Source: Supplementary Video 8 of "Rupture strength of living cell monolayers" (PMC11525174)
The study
The authors grow MDCK II (dog kidney epithelial) monolayers between two test rods, digest away the collagen support so that the cell sheet hangs freely in medium, and measure its mechanics while it is stretched, with or without drugs acting on actomyosin.

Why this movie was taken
It belongs to a set of drug treatments (blebbistatin, DMSO control, calyculin, latrunculin B) before a stretch. Here a wild-type monolayer is given 20 nM calyculin, a phosphatase inhibitor used to raise myosin contractility, for 20 min, then a steady ramp in deformation at 1% per s (per the caption; a related figure legend gives 0.3% per s), applied by moving one rod with a motorised manipulator. Single panel, greyscale bright-field at low magnification (2x objective), no fluorescent marker. The printed clock is in seconds, from -1284 s to 309 s; stretch starts at 0. The caption also says drug was added at 0, which conflicts with the 20 min pretreatment; negative times are probably the incubation. About one distinct image per 4 s. Scale bar 500 µm.

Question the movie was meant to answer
How does a calyculin-treated monolayer look and behave before and during the applied stretch?

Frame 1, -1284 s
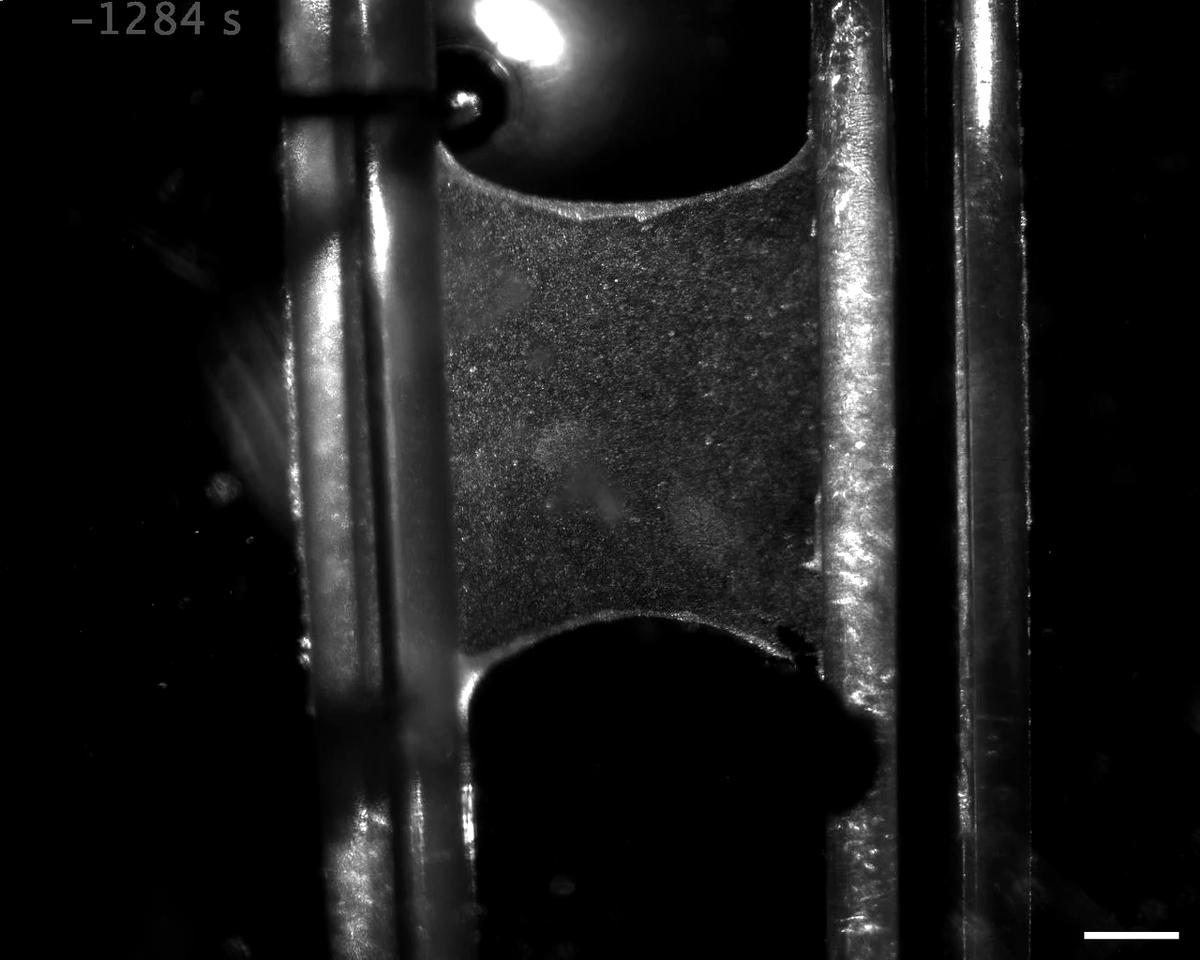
This is a suspended MDCK II epithelium, a sheet one cell thick that hangs in medium between two rods, about 2 mm apart, where its cells remain anchored. With the collagen digested, no substrate shares the load, so any force must pass from cell to cell. In epithelia generally, E-cadherin junctions couple neighbouring actomyosin cortices and desmosomes couple their keratin networks. Myosin II pulling on cortical actin gives such sheets a resting tension, while keratin carries more of the load at large strain.

Calyculin inhibits the phosphatases PP1 and PP2A, including myosin phosphatase, so regulatory light chains should stay phosphorylated and contractility should rise. The experiment asks how that extra prestress changes the sheet's appearance and its response when one rod is pulled away.

At -1284 s, probably the start of incubation, the monolayer is finely grained and continuous except at one corner. There, beside the rod, a small oval hole roughly 0.2 mm long already pierces the sheet just inside its lower rim, leaving only thin strands between it and the medium; cells were probably lost there during preparation. Load must pass around this gap, so it is a possible weak point. Both free edges bow inward, as expected for a sheet under tension held only at its rods, though preparation may also have set this shape. The brighter rims suggest thickened or curled margins; in other suspended MDCK sheets, actomyosin asymmetry between the apical and basal sides drives such curling. This frame alone cannot show a drug effect.

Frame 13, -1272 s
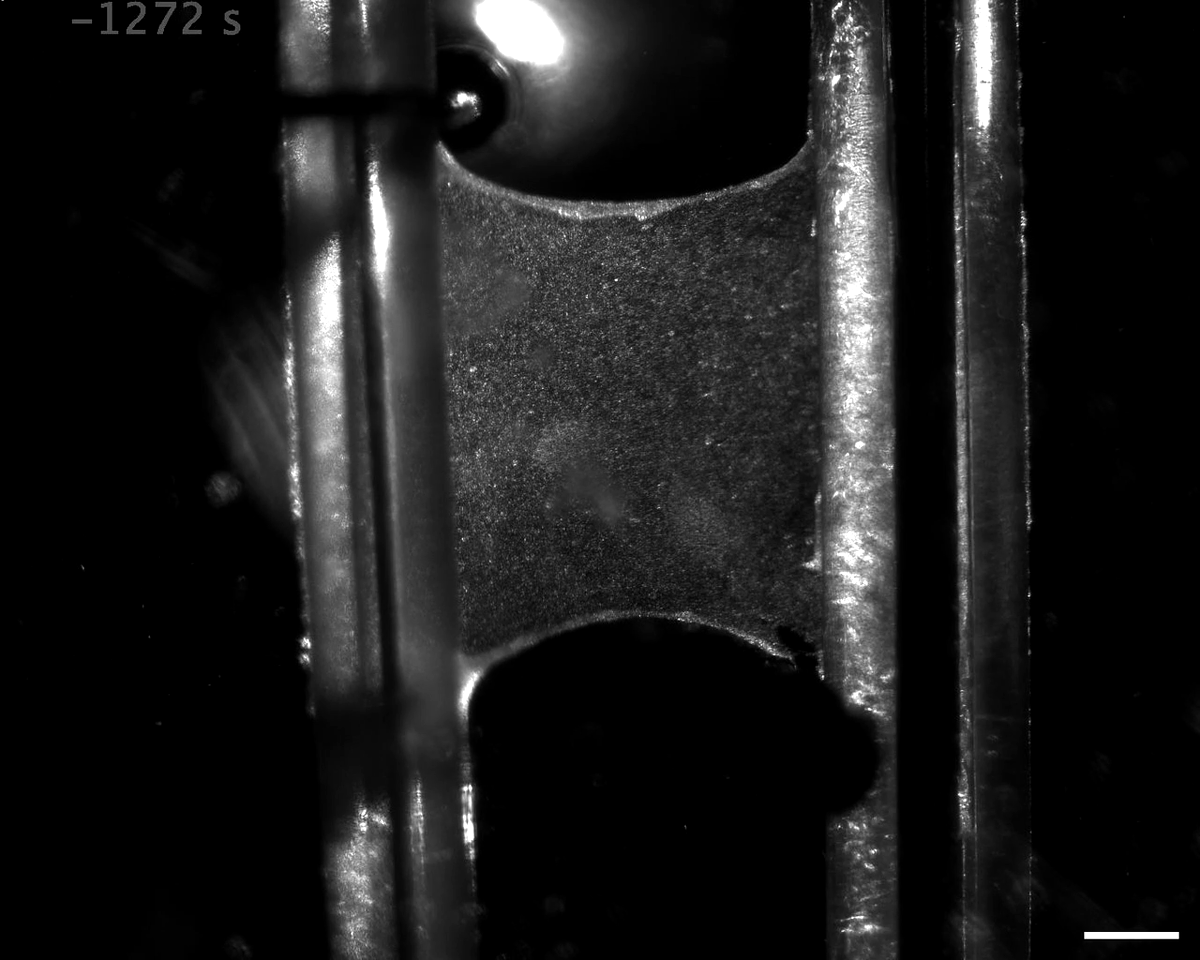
The monolayer holds a steady mechanical balance over these 12 s: its free margins keep the same inward curve, its rims look no thicker, and the ragged corner by the rod neither spreads nor closes. Junctions there are therefore carrying their present load without visible tearing.

This stillness does not show that myosin activity is unchanged. If incubation has just begun, calyculin must still enter the cells, and phosphorylated light chain probably accumulates over minutes as kinases act with less phosphatase opposing them. The rods also hold the sheet at fixed length, so its cells would contract almost isometrically, raising tension with little shortening. Only the free margins can move much, and their curvature reflects the balance between pull along the edge and tension in the sheet. If both rose in proportion, the outline would hardly change, so shape alone is a weak gauge of contractility here.

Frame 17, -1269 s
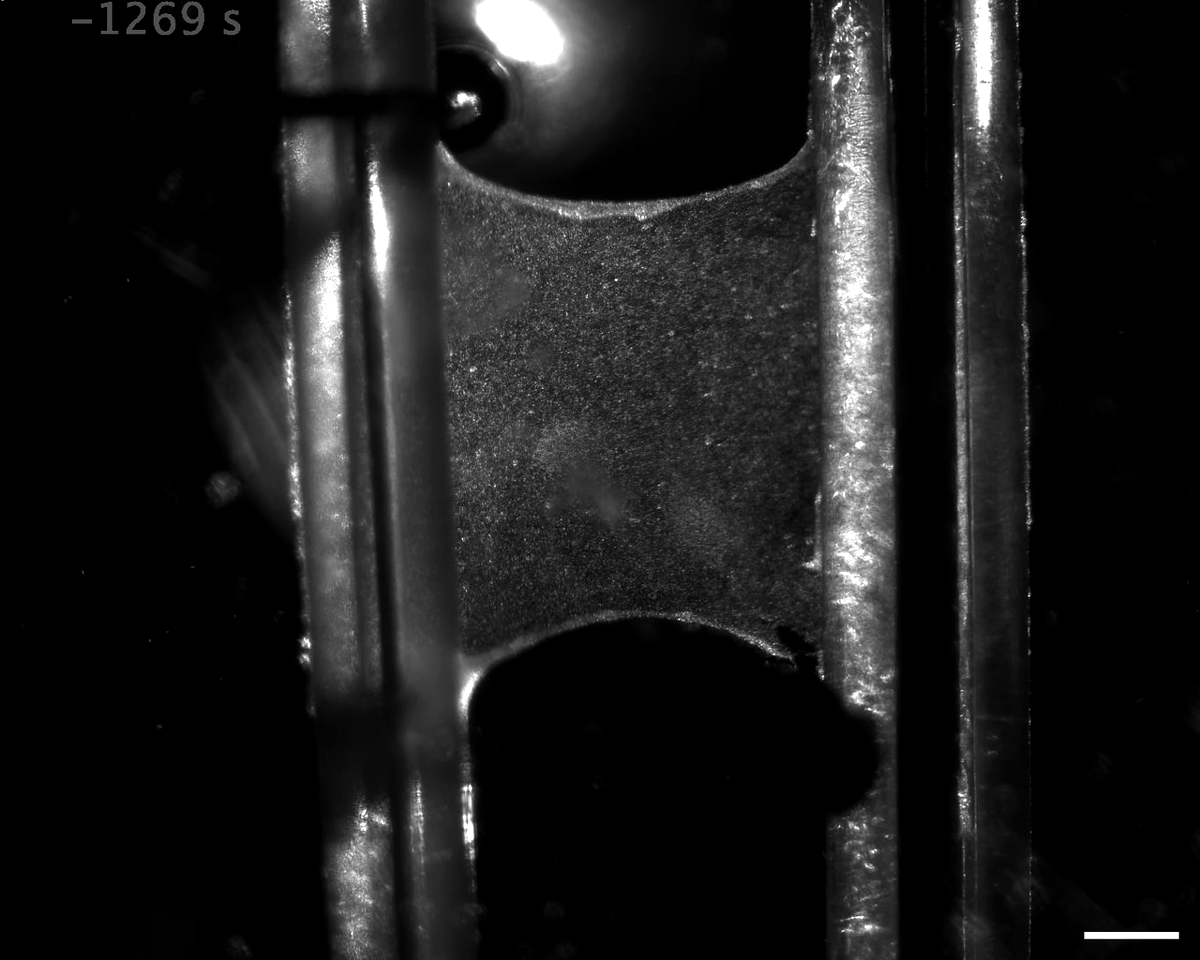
The monolayer stays in mechanical balance over these 3 s. Its free margins, its rims and the ragged corner by the rod all hold their positions, and the fine grain of the sheet shows no coordinated drift toward a rod or an edge. The cells are therefore not visibly flowing or pulling tissue from one region into another, as might be expected if contractility rose much more in one part of the sheet than elsewhere.

The interval is short compared with the minutes over which phosphorylated myosin light chain probably builds up, so it says little about calyculin. At this magnification each cell spans only a few pixels, so small cortical contractions or junction shortening within single cells could go unseen.

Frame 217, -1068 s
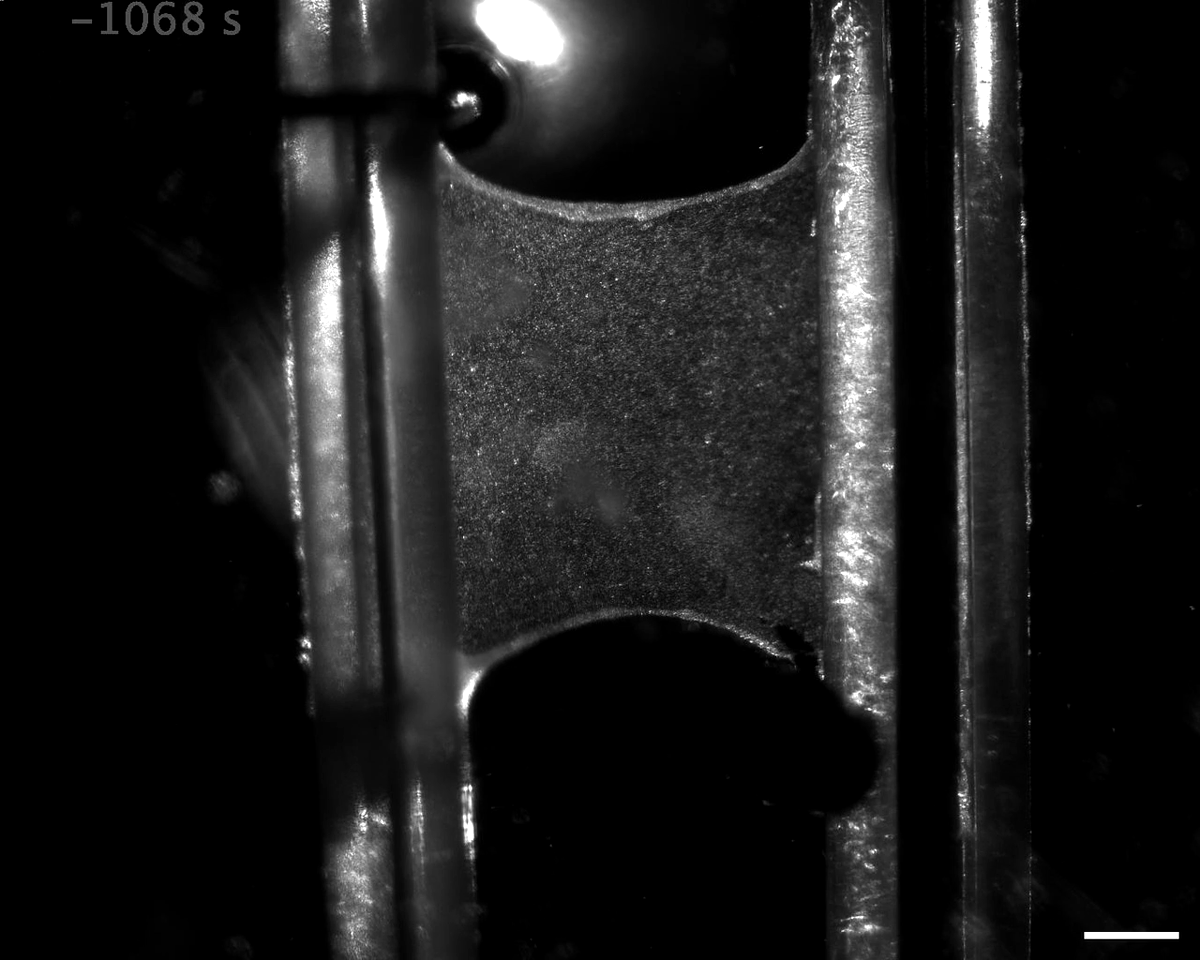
The monolayer narrows slightly over these 200 s, to some three and a half minutes into the probable incubation, while staying continuous and anchored to both rods. Both free margins draw inward, the lower by roughly 7 to 18 µm and the upper by 3 to 7 µm, so the sheet loses about 16 µm, or 0.7%, of its width near the waist. Nearly all of this comes after about -1180 s, with the rods still. The ragged corner does not spread, so junctions withstand whatever tension has built up.

This is the direction a rise in contractility would produce. However, the study's DMSO-treated sheet narrows by a similar fraction, about 0.6%, in its first 200 s, so slow creep or settling under resting tension would explain it as well.

If calyculin is already raising myosin phosphorylation, the extra pull is probably borne almost isometrically by the cortices and junctions. The absence of any bulk retraction or tearing argues against strong, unbalanced contraction so far, but not against a rise in tension.

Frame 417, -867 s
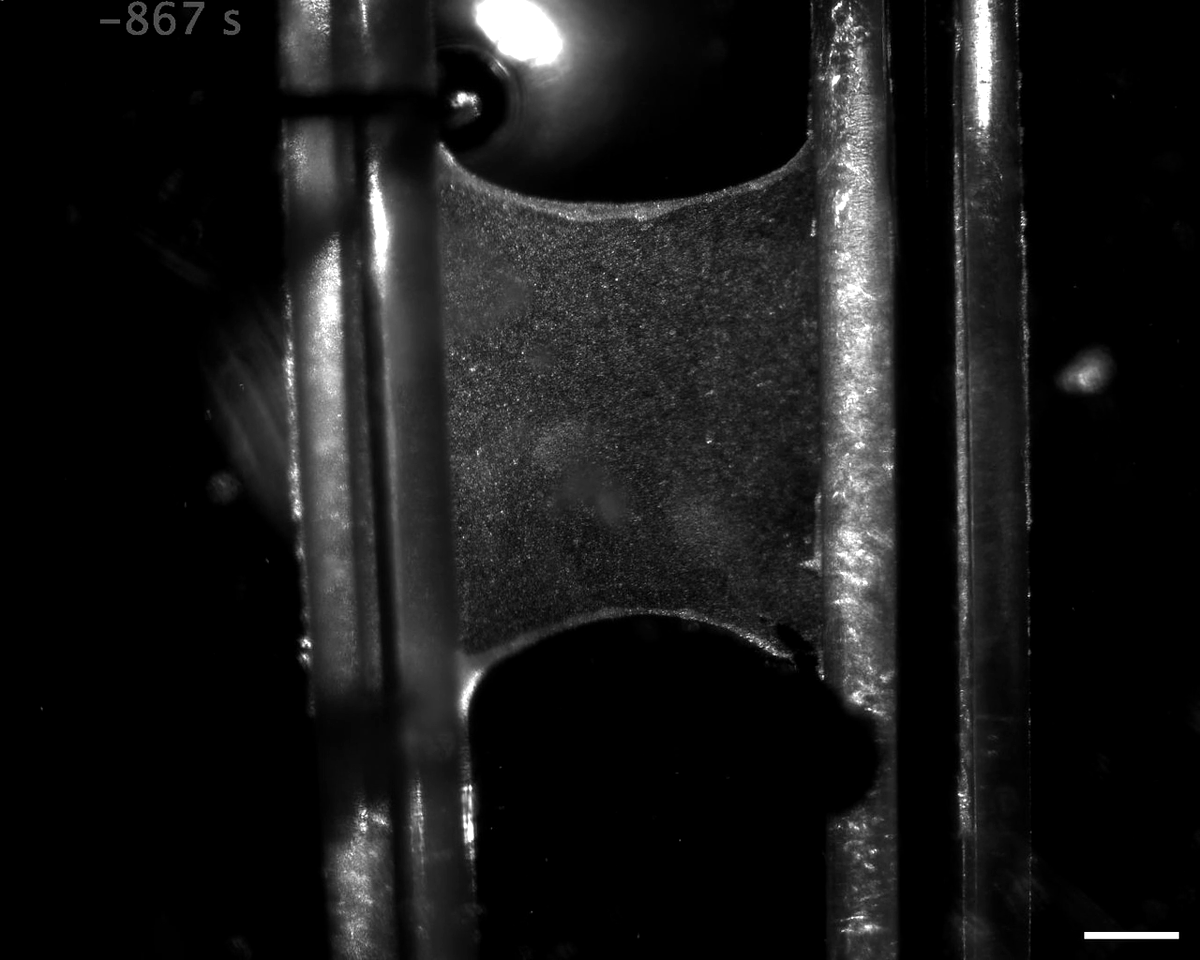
The monolayer holds its shape for another 200 s, to about seven minutes into the probable incubation. Its slow narrowing fades: the sheet loses only about 7 µm more between its margins, almost all before -960 s, and then stays steady. Both rims grow no thicker and the ragged corner stays as it was, so the junctions and rod attachments carry the load without visible failure. A narrowing that slows this early looks more like settling under resting tension than progressive contraction, though it does not exclude a small drug response.

If calyculin has begun to raise myosin light-chain phosphorylation, the added pull is probably borne at nearly fixed length, spread evenly enough that no region visibly gathers tissue from another. A slow or modest response to 20 nM would look the same. The cells' scattered light dims by about a tenth, which could mean smoother cell surfaces, but a small tilt, focus or illumination change would do the same. No patches of rounding appear and no new gaps open, so there is no sign here of the cell detachment that excessive phosphatase inhibition can cause in other epithelia.

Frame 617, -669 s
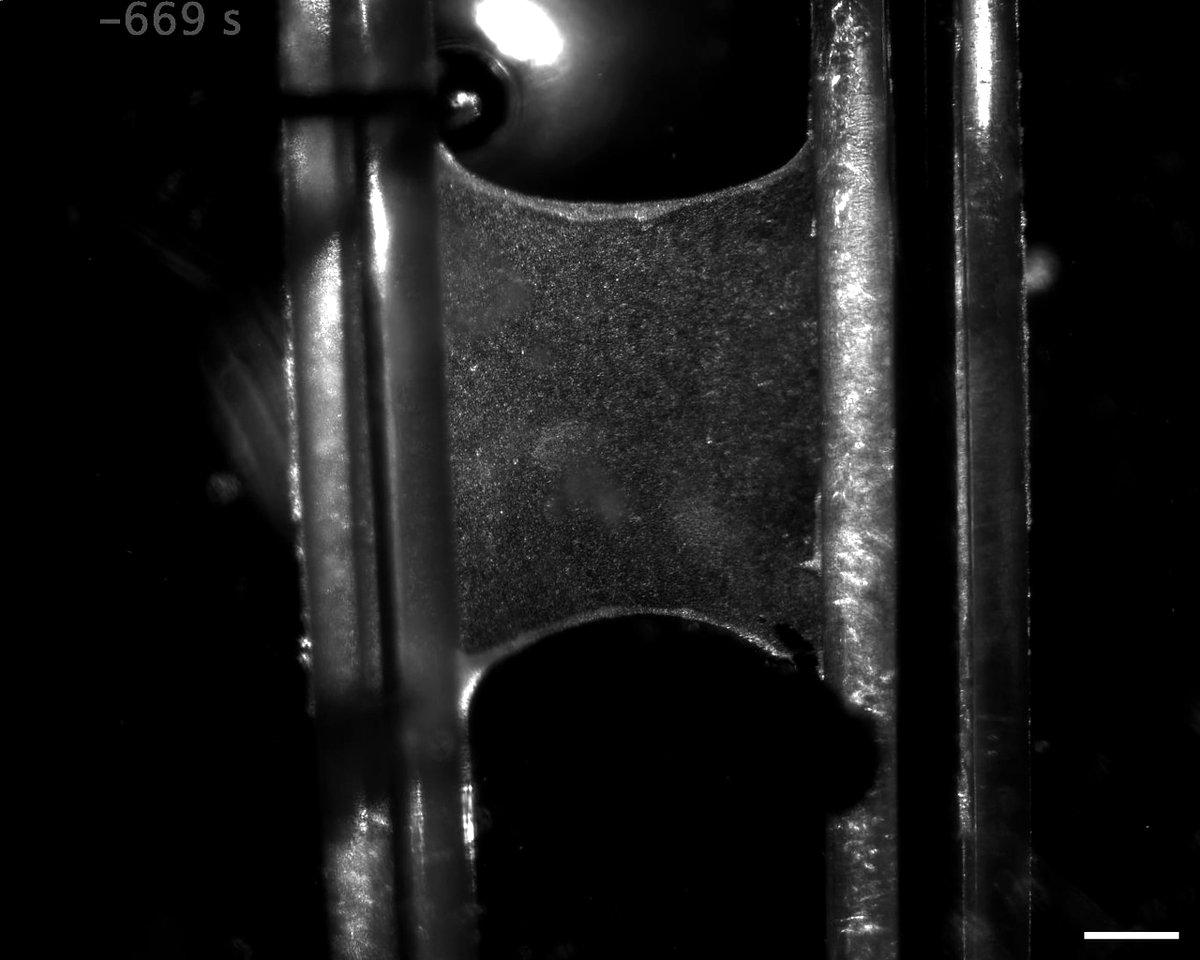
The monolayer remains in mechanical balance for another 200 s, to about ten minutes into the probable incubation, roughly half of it. The distance between its free margins changes by about 1 µm, the ragged corner by the rod keeps its position, and no new hole or fold appears, so the junctions and rod anchorages hold whatever tension the cells now generate.

The slow narrowing of the earlier minutes has therefore paused, and the dimming of the cells' scattered light has stopped, with a slight recovery. Neither behaves like a steadily growing contraction, and nothing here reports myosin phosphorylation directly.

With several more minutes for calyculin to act, the steady outline argues more firmly against strong uneven contraction. A uniform rise in tension held at fixed length, or simply a weak response to 20 nM, remains possible; the outline cannot separate them.

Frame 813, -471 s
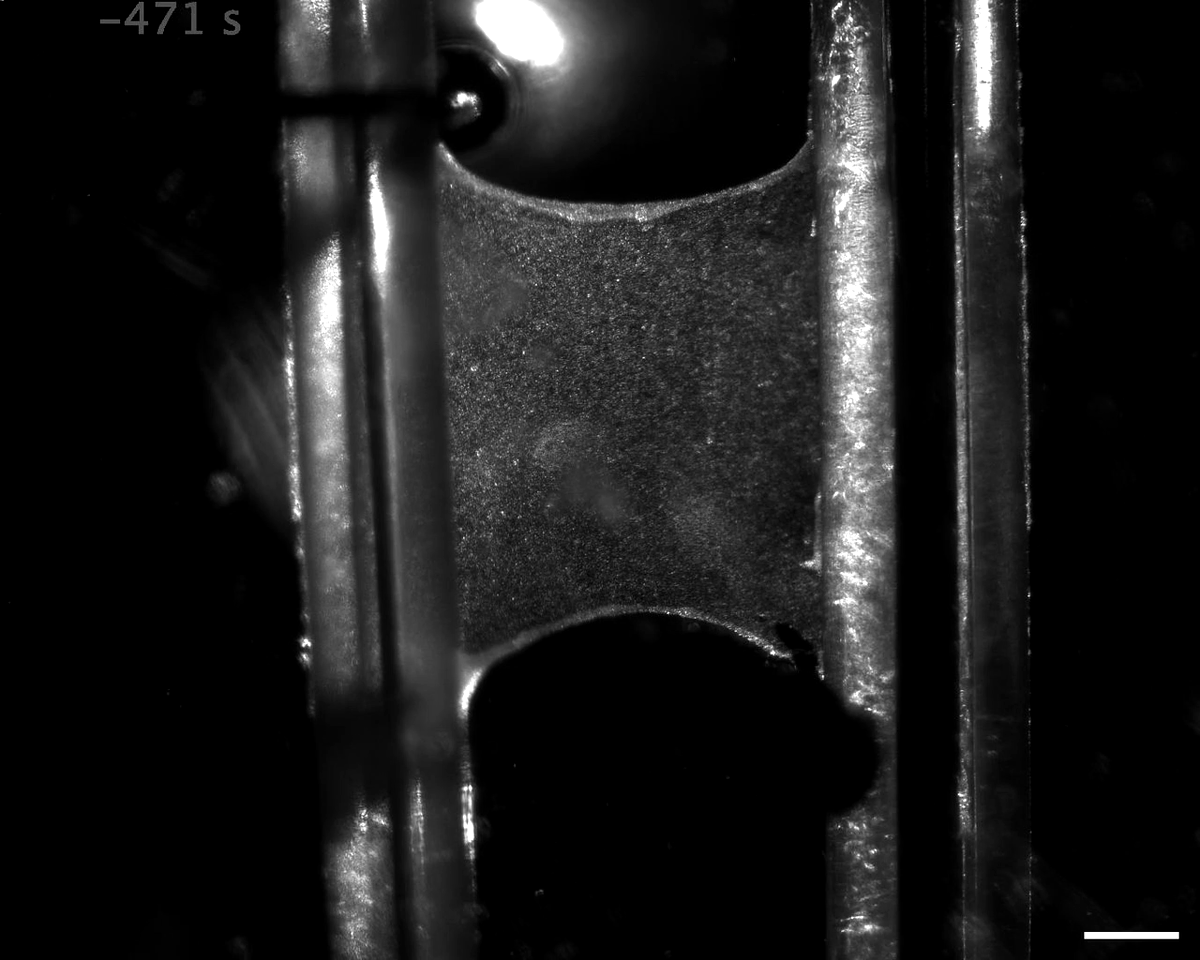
The monolayer resumes a very slow narrowing over this 200 s, to about thirteen and a half minutes into the probable incubation. Its margins close by about 6 µm, 0.3% of the width, mostly through the lower one, while the rods stay still. The ragged corner does not spread, and specks within the sheet keep their places to within several micrometres, so tissue is not visibly slipping from its anchorage.

The cells' grain brightens back to nearly its level at the start. That reversal makes tilt, focus or illumination a likelier cause of the earlier dimming than a lasting change in cell surface shape.

By now calyculin has probably had time to enter the cells and shift myosin light chains toward the phosphorylated state. If so, any added tension is either modest or even enough for junctions and rods to hold it with almost no shortening. Passive creep would look the same; a force reading would be needed.

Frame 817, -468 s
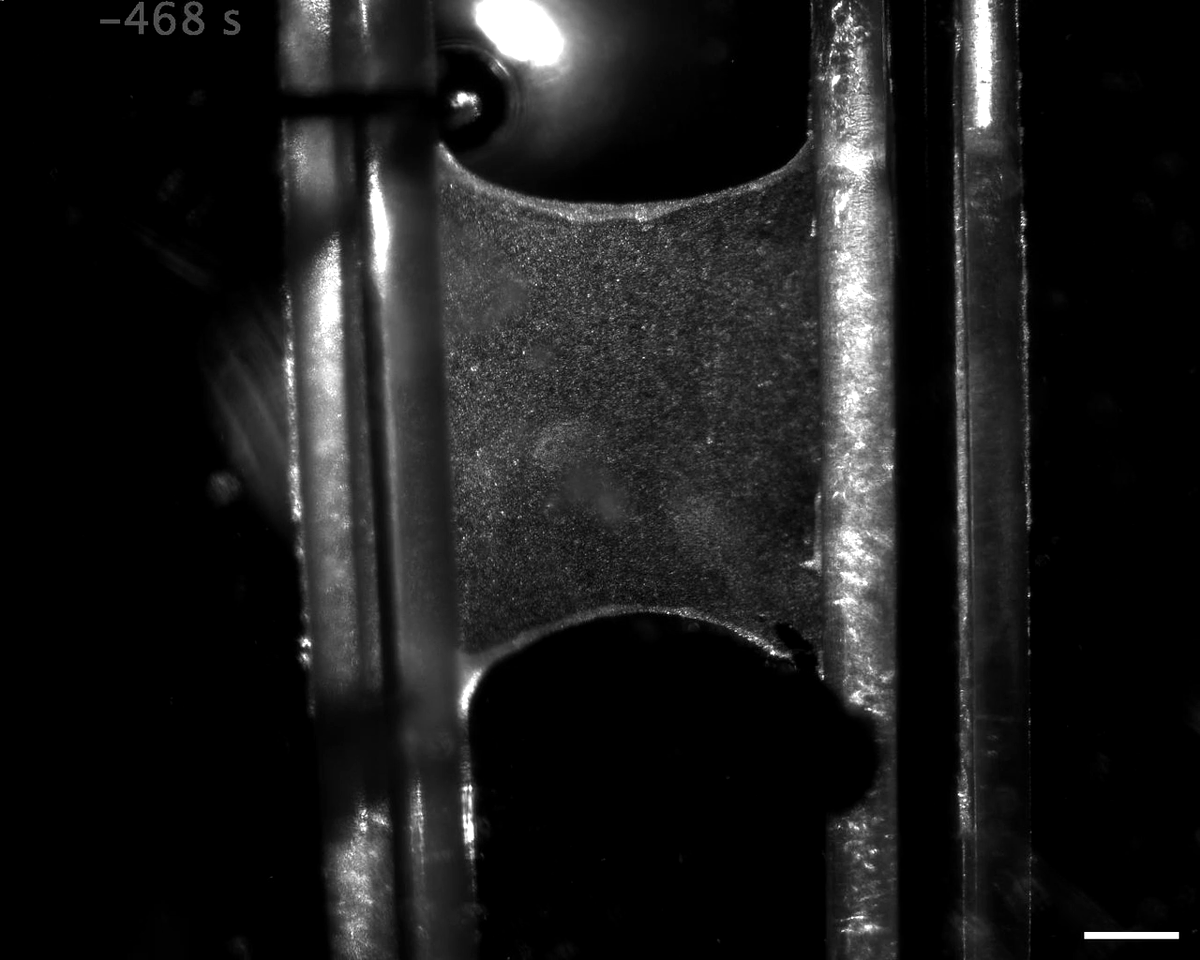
The monolayer stays in mechanical balance over these 3 s. Its free margins, the ragged corner and the line where its cells meet each rod all hold their positions, and specks within the sheet do not shift relative to the rods. Junctions and anchorages therefore show no sudden slip or rupture, though slow tension changes driven by myosin phosphorylation would not show over so short a time.

The clearest difference is in the light reflected by the rod near the upper margin, which changes while the adjoining tissue stays still. Illumination can thus vary without any cell response, another reason not to read the sheet's brightness as cell shape. Whether calyculin has raised tension at this fixed length remains unresolved.

